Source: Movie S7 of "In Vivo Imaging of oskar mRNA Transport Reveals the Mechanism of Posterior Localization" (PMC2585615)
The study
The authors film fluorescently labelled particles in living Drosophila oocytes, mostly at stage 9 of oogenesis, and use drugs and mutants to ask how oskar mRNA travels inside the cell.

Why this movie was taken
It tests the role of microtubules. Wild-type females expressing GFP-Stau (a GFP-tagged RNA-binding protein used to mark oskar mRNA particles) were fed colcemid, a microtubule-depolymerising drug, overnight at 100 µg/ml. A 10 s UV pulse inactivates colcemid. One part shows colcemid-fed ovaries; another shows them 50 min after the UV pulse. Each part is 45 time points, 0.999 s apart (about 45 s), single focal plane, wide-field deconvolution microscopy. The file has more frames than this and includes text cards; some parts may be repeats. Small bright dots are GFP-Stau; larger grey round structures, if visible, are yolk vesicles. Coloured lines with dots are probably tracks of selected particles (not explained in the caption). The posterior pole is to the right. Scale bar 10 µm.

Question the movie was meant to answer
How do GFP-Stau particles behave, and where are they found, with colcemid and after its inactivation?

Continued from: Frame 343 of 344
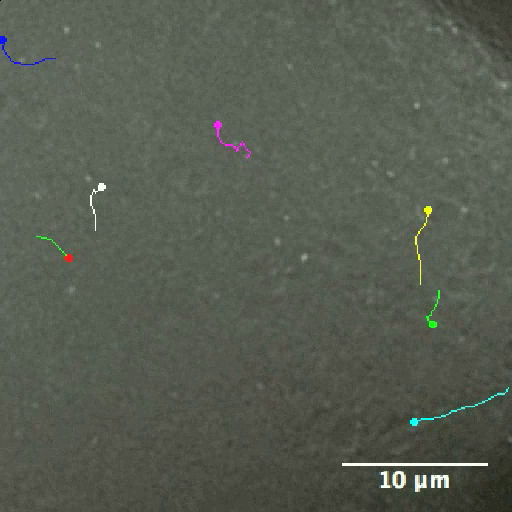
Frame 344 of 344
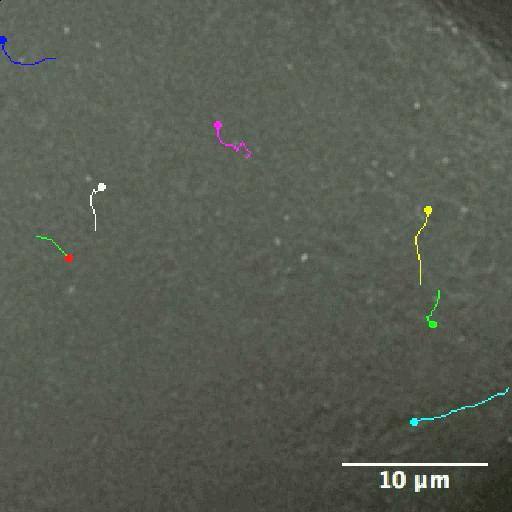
The oskar particles do not move in this last step, but the oocyte has not been sampled anew: neither the seven tracked particles nor the untracked GFP-Stau dots shift, even by the usual jiggle. The slow pass fills 90 frames for 45 time points, each shown twice.

Overall, particles seemed stalled and scattered under colcemid, whereas 50 min after its inactivation several make independent runs at motor-like speeds in mixed directions, and some line the posterior cortex. Regrown microtubules that let motors work again are the likeliest explanation. The comparison has limits, though. The treated oocyte was filmed for only about half a minute and was neither enlarged nor tracked. I could follow only about a dozen particles for long in its yolk-poor cytoplasm, and even in untreated oocytes only about 12% move (PMC5643094), so rare runs there cannot be excluded. The oocytes probably differ too, so the movie does not show that the posterior particles arrived after the UV pulse.

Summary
The oocyte carries oskar mRNA in Staufen-containing particles. From other work, kinesin drives them along microtubules with a weak posterior bias, and the cortex anchors some on arrival. Under colcemid (frames 29-58, 30 time points, about 29 s at 1 s each; replayed in 59-88), the GFP-Stau particles stayed scattered. Those followed in the yolk-poor cytoplasm strayed only about 0.2 µm over 12 s; others crossed the focal plane, and no posterior crescent was visible.

Fifty minutes after the UV pulse, the oocyte shown (frames 145-189, 45 time points) had particles beading the posterior cortex, where they stayed, and a few interior particles made short runs. Frames 190-209 hold the last time point. Frames 210-254 enlarge the posterior cytoplasm over the same 45 time points and mark seven particles travelling about 2.5-7 µm, five of them at 0.45-0.8 µm/s, in mixed directions. Untracked neighbours barely moved, so streaming cannot explain the runs. Frames 255-344 replay them at half speed. Motors working on regrown microtubules are the likeliest cause.

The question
The movie answers partly. With colcemid, particles are scattered and I could follow no sustained directed run (frames 29-58). After inactivation, several particles run independently at motor-like speeds, while others line the posterior cortex (frames 145-189 and 210-254). This supports microtubule-dependent transport and argues against irreversible poisoning.

The gaps are that microtubules are unlabelled, the oocytes are probably different, and the treated cell was filmed more briefly and neither enlarged nor tracked. About a dozen particles could be followed for long in its yolk-poor cytoplasm, and only about 12% move even in untreated oocytes (PMC5643094), so rare runs under colcemid remain possible. Three of the seven recovered runs are recognisable without markers; the fainter ones rest on the authors' tracking. Seven selected tracks cannot measure posterior bias, and the posterior particles may predate the UV pulse: in the study's Movie S6, a posterior cap is still present 15 min after colchicine injection. Replays add no independent evidence.

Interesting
1. Two particles set off about 1.3 µm apart, about 9 s apart, in opposite lateral directions, and some runs turned or paused (frames 210-254). Regrown tracks may be locally mixed in polarity, or a minus-end motor may also act. I am confident of the opposing runs, unsure of the cause. Imaging GFP-Stau with labelled EB1, then with kinesin or dynein reduced, would separate these.

2. Posterior cortical particles held still for at least half a minute while interior ones ran (frames 145-189). They may be anchored independently of transport. Confidence is moderate, since slow exchange would be missed. Photobleaching the posterior, with and without actin or myosin V disruption, would test this.

3. The nucleus lay close to the anterior border but away from both visible lateral edges in both oocytes (frames 29 and 145). Colcemid may have let it slip sideways from its dorsal-anterior corner, and 50 min may be too short to restore it. Confidence is low, because a face-on view would look the same. Three-dimensional imaging of one oocyte before and for hours after UV would tell.

